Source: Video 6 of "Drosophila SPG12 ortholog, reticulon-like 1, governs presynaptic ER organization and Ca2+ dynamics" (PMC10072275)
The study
The authors use motor neuron terminals on body-wall muscles of dissected third-instar Drosophila larvae to ask what Rtnl1, a protein that shapes the endoplasmic reticulum (ER), does for the presynaptic ER and for calcium in the cytosol, ER and mitochondria when the nerve is stimulated.

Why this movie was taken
It shows one Rtnl1[18] mutant (likely null allele), to be compared with a wild-type movie made the same way (Video 5). A motor neuron driver for Type Ib terminals (Ib-GAL4) expresses two markers: myr::GCaMP6s (green), a calcium sensor on the cytosolic face of the presynaptic plasma membrane, brighter when calcium rises; and tdTom::Sec61β (magenta), an ER membrane marker. The recordings were made at muscle 1, segments A4-A6. The cut nerve is held in a suction pipette and stimulated at 30 Hz (2 s in the matching figure); the word "STIM" marks the stimulation period. Single merged panel, widefield, in saline with 1 mM calcium; the methods give 50 frames per second. The printed clock is in seconds, from 00:00 to 00:19. Scale bar 10 µm.

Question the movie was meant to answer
Does presynaptic cytosolic calcium in this mutant terminal change around nerve stimulation, and if so when, where and by how much?

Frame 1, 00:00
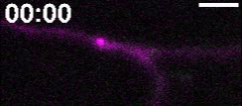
A motor neuron terminal lies along muscle 1 and is at rest, with presynaptic calcium low. Tubular ER runs continuously through it: tdTom::Sec61β traces the arbor as one strand that splits into two branches, and it is diffuse because widefield imaging cannot separate individual tubules. One compact spot before the fork is much richer in ER membrane, perhaps a local cluster or a sheet-like patch. A single frame cannot say whether losing Rtnl1, which helps curve ER membrane into tubules, caused it.

In such terminals, action potentials open voltage-gated calcium channels at active zones, and the calcium that enters triggers glutamate release onto the muscle. Pumps, the sodium-calcium exchanger, mitochondria and the ER then clear or buffer it, and the ER can also release calcium. The 30 Hz train will ask how large and how lasting the cytosolic rise is when the ER lacks this shaping protein.

Myr::GCaMP6s, just inside the plasma membrane, is barely detectable along either branch, close to the muscle area beside the nerve, which carries almost no signal. This fits low resting calcium, though weak sensor expression would look the same until stimulation tests it. No STIM mark is shown, so this is the baseline.

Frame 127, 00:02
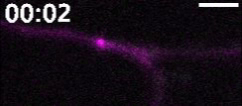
The terminal stays at rest over these two seconds. Myr::GCaMP6s remains barely detectable along the strand and both branches, with no flash or spreading wave, so there is no sign of spontaneous firing or of calcium release from the ER large enough for this sensor to report. Influx and clearance are probably balanced at a low level, as expected with the nerve cut from the central nervous system and no STIM mark yet. The baseline is steady enough to measure a later rise against, though weak sensor expression is still not excluded.

The ER also holds its arrangement. The Sec61β-rich spot before the fork stays in place, whereas a cargo carried by fast axonal transport, at around 1 µm/s, would probably have shifted visibly. That favours a stationary ER accumulation, but does not tie it to the loss of Rtnl1. The small brightness differences along the branches are no larger than frame-to-frame noise.

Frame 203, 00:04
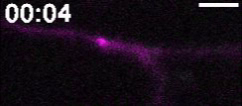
The terminal is still at rest, with no STIM mark and no sustained rise in myr::GCaMP6s along the strand or either branch. About four seconds of quiet baseline make spontaneous bursts in the cut nerve unlikely. They also show that losing Rtnl1 does not by itself cause calcium surges large enough to detect here, although a steadily raised resting level could not be recognised without calibration or the wild-type movie.

A very faint patch of sensor signal lies in the angle between the two branches, off the main ER strand. It was already present at 00:02 and only flickers, so it is not a calcium event. It may be an out-of-focus bouton with little visible ER, or tissue background; a response to the train would favour a bouton.

The Sec61β-rich spot has now held its place for four seconds, supporting a stationary ER accumulation. Its slight change in outline is no larger than small movement or focus drift would give.

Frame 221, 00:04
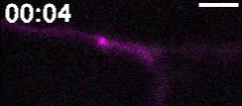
The terminal is still at rest. Over these few tenths of a second, with no STIM mark, myr::GCaMP6s does not rise along the strand, at the fork or in either branch. This stretch is short but informative: GCaMP6s typically stays bright for hundreds of milliseconds after calcium rises, so even a brief burst of spikes should have left a glow across several successive frames. A lone spike could still pass unnoticed with a sensor this dim.

The faint patch between the branches has sunk almost into the background, within its earlier flicker, so it is neither a calcium fall nor evidence for a bouton.

The ER keeps its continuous course, and the Sec61β-rich spot stays where it was. Its slightly rounder outline and the patchy ER signal near the fork vary no more than between neighbouring frames, so they do not show ER remodelling.

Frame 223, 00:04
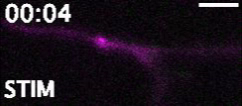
The nerve is now being driven: the STIM mark has come on, so action potentials should be reaching the terminal every 33 ms and opening calcium channels at active zones. Myr::GCaMP6s has not yet brightened clearly along the strand, at the fork or in either branch. This does not show that influx has failed in the mutant. Probably only the first spike or two have arrived, and GCaMP6s, which binds calcium cooperatively and brightens slowly, typically needs several closely spaced spikes to give a large signal.

The faint sensor patch between the branches is slightly more visible again, but no more than in its resting flicker, so it cannot be called the first response.

The Sec61β-rich spot holds its position. The ER signal around the fork looks a little broader and joins the side branch more smoothly, but Sec61β there is no stronger than in the frames just before, so this is noise rather than remodelling. The arbor makes no sudden jump as STIM appears, so there is no sign yet of a muscle twitch. It had already been drifting sideways by about 0.2 µm over the previous half second, before any spike was evoked.

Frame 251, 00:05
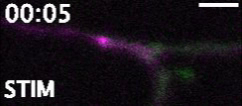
Calcium is now building up inside the stimulated terminal. Myr::GCaMP6s first clears its resting noise about 0.1 s into the train, after only a few spikes, and then climbs steadily over roughly half a second rather than jumping. At 30 Hz about 17 spikes have arrived, so each probably adds calcium faster than pumps and buffers remove it, while the slow sensor smooths the steps. The fork, the branches and the patch rise together with no visible wave, as expected if spikes open channels throughout the terminal almost at once; this argues against a slowly spreading ER release, though the ER could still contribute.

The fork now gives the strongest sensor signal, about three times its resting level, although the overlapping ER marker makes it look less striking than the patch. The patch between the branches brightens more than fourfold, well beyond its resting flicker. This favours a bouton with little visible ER over tissue background.

The rise extends back to the Sec61β-rich spot. The strand upstream of it shows little, perhaps because it is axon with few calcium channels, or has less sensor. The mutant therefore retains evoked calcium entry, but whether it is reduced needs the wild-type comparison. The ER course is unchanged.

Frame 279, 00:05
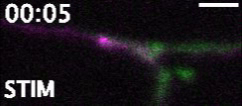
Calcium keeps accumulating as the train continues. Myr::GCaMP6s brightens further at the fork, in both branches and in the neighbouring patch, gradually over about half a second and with no clear plateau. Entry through calcium channels probably still outpaces extrusion and uptake into mitochondria and ER, although the sensor's slow, cooperative calcium binding could also prolong the climb.

The rise is uneven. The fork carries the most sensor signal, closely followed by the patch, which stands out because almost no ER marker overlaps it. The patch's signal now almost meets the adjacent branch, so it is probably a bouton attached there; sensor amount and focus could account for local brightness as well as higher calcium. The stretch between the fork and the Sec61β-rich spot has also brightened about fourfold, much as the branches have, and the response continues up to the spot itself. It then drops within a few micrometres upstream. This fits calcium entry that begins near the spot, with the strand before it being axon.

The Sec61β-rich spot stays put. The ER looks fainter where the side branch leaves the fork, but its signal there varies between frames, so this does not show a break in the ER.

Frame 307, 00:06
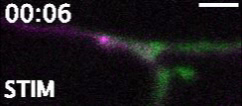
Calcium in the stimulated terminal is still climbing, but more slowly. Over about half a second, with the train still running, myr::GCaMP6s gains roughly a fifth of the whole rise so far at the fork, in the branches and in the neighbouring patch alike, clearly less than in the half second before. Each spike's calcium entry is probably now more nearly matched by removal. In other Drosophila motor terminals, calcium reaches a plateau during a train, and blocking the plasma membrane calcium pump slows its later recovery (PMC4282566). Sensor saturation could flatten the signal too, so the slowing alone does not measure clearance in the mutant.

The response occupies the fork, both branches, the patch and the stretch back to the Sec61β-rich spot. Upstream of the spot the rise halves within about 2 µm and is only about a tenth as large by some 6 µm. The little signal there climbs later than in the arbor, which would fit calcium diffusing back into an axon that admits little of its own. The spot stays put; its softer outline varies between frames. Thus, about a second of high calcium has not visibly rearranged the ER.

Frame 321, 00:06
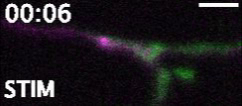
Calcium in the stimulated terminal has reached its crest. With the train still on, myr::GCaMP6s tops out about 1.8 s after STIM began and then slips back by several per cent at the fork, in both branches and, least clearly, in the bouton-like patch. The levelling strengthens the earlier reading that removal has caught up with entry, although a sensor close to saturation would also look flat.

The small dip appears at all these sites while Sec61β holds steady, so focus drift is an unlikely cause. Calcium entry may be weakening slightly, as when channels inactivate or some spikes fail, or extrusion may have strengthened. The last stimulus could also have come a little before the mark disappears. A dip this short cannot separate these.

Most of the signal stays confined to the arbor downstream of the Sec61β-rich spot, and the strand beyond its first few micrometres remains nearly dark. The ER keeps its course and the spot its place. The fall after the train will test clearance better than this crest.

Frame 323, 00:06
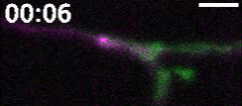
The train has just ended, as the STIM mark is gone, so spike-driven calcium entry should have stopped and removal should now be acting unopposed. Myr::GCaMP6s has not yet fallen clearly: the fork, both branches and the bouton-like patch stay close to their plateau brightness, with differences no larger than frame-to-frame flicker.

This does not mean that clearance is impaired in the mutant. Probably only a fraction of a second has passed, and GCaMP6s releases calcium slowly, so its light typically outlasts the true calcium level by hundreds of milliseconds. Any residual calcium after the train would also add to the glow. The coming seconds should show whether the pumps and exchangers bring the terminal back to baseline.

The signal has not spread into the strand upstream of the Sec61β-rich spot, so the end of firing brings no visible delayed calcium release there. The spot and the ER course are unchanged.

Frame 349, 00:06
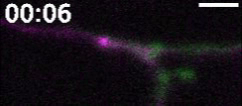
Calcium is now being cleared from the terminal. With firing over, channel entry has stopped, and within about half a second myr::GCaMP6s loses more than a third of its evoked signal at the fork, along both branches and in the bouton-like patch, all at nearly the same rate. The plasma membrane calcium pump probably does most of this work: in other Drosophila motor terminals blocking it slows recovery (PMC4282566), and long inhibition of mitochondrial metabolism slows the decay strongly (PMC5818553). The mutant terminal can therefore still lower its calcium, although a mild slowing would need the wild-type decay to detect.

The signal is still well above rest. Slow calcium unbinding from GCaMP6s probably accounts for part of this, and residual calcium for the rest. The arbor declines together, with no second rise to suggest a large delayed release from the ER. Only the weak signal in the strand upstream of the Sec61β-rich spot hardly falls yet, as expected if calcium is still diffusing into it from the arbor.

The fork now looks richer in ER mainly because the overlapping sensor signal has faded; the spot keeps its place before it.

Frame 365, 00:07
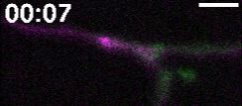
Calcium clearance continues, and the terminal has not yet returned to rest. Over a few tenths of a second, myr::GCaMP6s dims further at the fork, along both branches and in the bouton-like patch, so that about half of the evoked signal is left. No part of the arbor lags far behind, so removal probably works all along it, as expected for pumps spread through the plasma membrane. Extrusion should also slow as calcium falls toward rest, and the sensor's slow calcium release stretches the tail further.

The fork still carries the most sensor signal, with the patch next. A swollen bouton has less membrane per volume than a thin branch, so its pumps might need longer to empty it, but the patch is losing signal as fast as its neighbours. Its brightness therefore more probably reflects sensor amount, focus or a larger load than slower clearance.

The strand upstream of the Sec61β-rich spot stays nearly dark, and its faint signal is now falling too, with no second calcium rise. The spot's slightly elongated outline is within frame-to-frame variation, so the ER shows no rearrangement.

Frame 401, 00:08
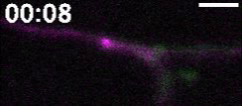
The terminal is now well into recovery, with calcium removal continuing without a rebound. Over roughly two thirds of a second, myr::GCaMP6s fades gradually at the fork and in both branches, leaving the branches faint but still above their pre-train level. The bouton-like patch, which lagged little if at all, now dims clearly too. Its rise with the train and fall afterwards strengthen the case that it is a living bouton with its own calcium extrusion.

The remaining glow over a second after firing probably combines slow calcium unbinding from GCaMP6s with residual free calcium. Mitochondria or the ER slowly returning calcium taken up during the train could also prolong it, but this sensor cannot separate these sources.

The Sec61β-rich spot shifts slightly together with the fork and patch, so the muscle or preparation probably moved a little, and the ER accumulation did not travel along the axon.

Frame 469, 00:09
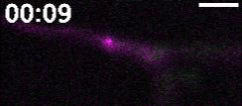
Calcium in the terminal is approaching its resting level, about two and a half seconds after firing stopped. Over a little more than a second, myr::GCaMP6s fades steadily until only about a tenth of the evoked signal is left in both branches and the bouton-like patch, and slightly more at the fork. The patch becomes a diffuse haze as it loses most of its signal. It therefore does not hold calcium longer than its neighbours, which weakens the idea that a larger volume slows its emptying.

Pumps and exchangers in the mutant can thus remove nearly all of the evoked load, with no visible rebound from ER or mitochondria. Sec61β also grows blurrier and about a fifth dimmer in the branches, so focus drift probably exaggerates the final fall a little. The evoked sensor signal drops by well over half in the same time, however, so most of the fall is real clearance. For the same reason, the fainter ER there does not show ER loss. The Sec61β-rich spot remains before the fork.

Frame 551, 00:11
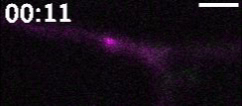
The terminal has almost finished clearing its evoked calcium, about four and a half seconds after the train. Myr::GCaMP6s is down to a few per cent of its evoked rise at the fork and in the bouton-like patch, and close to its pre-train level along both branches. The slow final stretch is expected, because extrusion weakens as free calcium nears rest, though at this brightness noise and slow fading of the marker hide any small residual elevation.

The patch briefly looks compact again before fading, so the diffuse haze in the last note was at least partly focus or noise. It seems to be the last place with signal, but the fork keeps at least as much, half hidden under its stronger ER marker, so the patch is not clearing more slowly.

The ER still runs through the fork into both branches, which supports focus rather than ER loss as the cause of its earlier dimming. The Sec61β-rich spot has not moved along the strand, and no second calcium rise appears.

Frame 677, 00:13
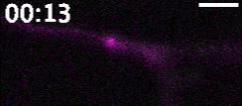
The terminal is back at rest as far as this sensor can show, six to seven seconds after the train. Over about two seconds myr::GCaMP6s stays close to its pre-train level at the fork and along both branches, and the bouton-like patch only flickers in and out of the background, as it did before stimulation. Calcium entry and extrusion are therefore probably balanced again at a low level. The lack of any late rise or spontaneous flash suggests that ER and mitochondria are not returning stored calcium fast enough to lift the cytosol visibly. A slow return that the pumps match would go unseen, and so would a small lasting elevation.

The ER upstream of the Sec61β-rich spot looks narrower and sharper at the end, but its width varies between frames, so focus and noise explain this better than tubules bundling or thinning. The spot stays fixed, and the ER still reaches both branches.

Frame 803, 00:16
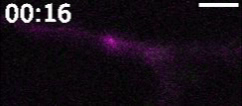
The terminal stays at rest, now about nine seconds after the train. Myr::GCaMP6s shows no flash, wave or renewed climb at the fork or along either branch, and the bouton-like patch only flickers at the edge of detection. The cut nerve is therefore not visibly firing on after the train, and the mutant's recovery looks stable rather than a brief dip before a second calcium release. Extrusion probably matches the small resting leak. Mitochondria and ER may still be unloading or refilling, but a sensor facing the cytosol cannot show that.

The ER keeps its course through the fork, and the Sec61β-rich spot has still not travelled, which further supports a stationary accumulation. Sec61β looks slightly dimmer and softer at the spot, and the strand upstream varies between sharp and diffuse. Focus changes, perhaps with some bleaching, explain this better than loss or dispersal of ER membrane.

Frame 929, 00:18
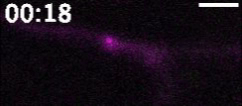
The terminal remains at rest, about twelve seconds after the train. Myr::GCaMP6s shows no flash, wave or slow climb at the fork or along either branch, and the bouton-like patch only flickers at the limit of detection. Resting calcium entry and extrusion are therefore probably still matched, with no delayed release from ER or mitochondria large enough to see. The sensor now sits slightly below its pre-train level at every site, which bleaching and softer focus would cause, so it need not mean unusually low calcium.

The Sec61β-rich spot keeps its place and is no brighter overall than at the start of this interval, whatever single frames suggest. Sec61β remains dimmer and broader throughout the strand than before the train, so bleaching and defocus together explain this better than loss of ER membrane at one site. The accumulation has outlasted a full cycle of calcium rise and recovery, and the ER still runs through the fork toward both branches.

This mutant terminal can therefore admit calcium during firing, from about the spot through the fork to the branches, and clear it within several seconds. Whether either step is weakened by losing Rtnl1 requires measured traces from several mutant and wild-type terminals.

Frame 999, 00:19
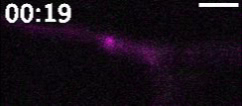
The terminal ends the recording at rest, about thirteen seconds after the train. Myr::GCaMP6s does not rise at the fork or along either branch, and only a faint trace flickers at the bouton-like patch, as it did before stimulation. Calcium entry and extrusion therefore probably remain balanced, although bleaching and softer focus would hide a small lasting elevation.

The Sec61β-rich spot stays in place. The ER looks denser just before the fork and narrower upstream at the very end, but both vary this much between neighbouring frames, so this is not remodelling. Widefield imaging could still miss changes in single tubules.

The only clear calcium response in this mutant terminal is thus tied to the train: a gradual rise to a short crest near its end, in the presumed synaptic arbor from the spot onward, then a decay that halves in about one second and finishes over several. Its true size, and any effect of losing Rtnl1 on it, cannot be judged from this one terminal without calibrated traces and wild-type replicates.

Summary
Action potentials open calcium channels at the terminal's active zones, and pumps, exchangers, mitochondria and ER then remove or buffer the calcium that enters. The cytosol of this Rtnl1 mutant terminal was quiet from 00:00 until the train began late in 00:04. Myr::GCaMP6s cleared its noise within about 0.1 s and then rose gradually and together at the fork, in both branches, in a neighbouring bouton-like patch and back to the Sec61β-rich spot. It reached half its rise after about 0.7 s and crested about 1.8 s into the 2 s train, probably as removal caught up with entry, although sensor saturation could look similar. It slipped back by several per cent before the STIM mark ended in 00:06. It then fell to half of its peak about one second after the crest, to about a tenth in 00:09 and to near baseline by about 00:11. It stayed there until 00:19, with no second rise. Slow calcium unbinding from GCaMP6s stretches this decay; focus drift adds only a little.

The ER kept its course through the fork. The Sec61β-rich spot ended about 2 µm from where it started, but the fork shifted the same way, so this was movement of the preparation rather than transport. Sec61β grew dimmer and blurrier everywhere, which fits bleaching and defocus.

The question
Yes, presynaptic cytosolic calcium changes around stimulation. It is low at 00:00, rising under STIM from late 00:04, highest early in 00:06, still high just after STIM ends, almost recovered at 00:11 and at rest at 00:19. The fork gives the strongest signal, closely followed by the patch; the two branches and the stretch between the Sec61β-rich spot and the fork respond about half to two thirds as strongly. Upstream of the spot the rise falls off within a few micrometres.

The movie answers "whether", "when" and "where" for this one terminal. For "how much", displayed sensor brightness at the crest is about five to nine times the resting level, depending on site. This is not a calibrated ΔF/F, because the resting level is close to background and includes some bleed-through from the ER marker. In the matching wild-type movie (Video 5) the displayed signal is much brighter, rises to half in about 0.36 s and takes about twice as long to halve. That fits a weaker response in this mutant terminal, but it compares one terminal with another, and sensor amount, focus and display scaling may differ. Mutants lacking Rtnl1 together with both REEP proteins showed no significant change in the cytosolic response, measured with a different sensor, at this same muscle (PMC7438849), so replicates are essential.

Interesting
1. The Sec61β-rich spot lies near the upstream limit of the calcium response and persists throughout. It could be a sheet-like ER patch, an ER accumulation where axon meets terminal, or aggregated marker. Wild-type terminals in Videos 5 and 9 also have stationary ER-rich patches, so such a patch alone is not a sign of Rtnl1 loss. Electron microscopy, a second ER marker and rescued larvae would test what it is.

2. The bouton-like patch rose about ninefold, the largest rise relative to rest, but shows little Sec61β. It may contain less ER, lie in a different focal plane or carry more sensor. It decayed as fast as its neighbours, so slow clearance does not explain its brightness. A small bouton in the wild-type movie likewise responds strongly with little visible ER. Confocal stacks with a membrane marker and a calcium-independent reference for sensor amount would separate these.

3. Upstream of the spot, the small calcium signal rose and fell later than in the arbor. This would fit calcium diffusing from the terminal into an axon with few channels, though the signal is faint and sensor level is unknown; sensor expressed with a Type Ib driver for this muscle was too dim for reliable recording in axons in related work (PMC7438849). Staining for Cacophony channels and Bruchpilot, plus ionomycin to reveal sensor levels, would distinguish these.

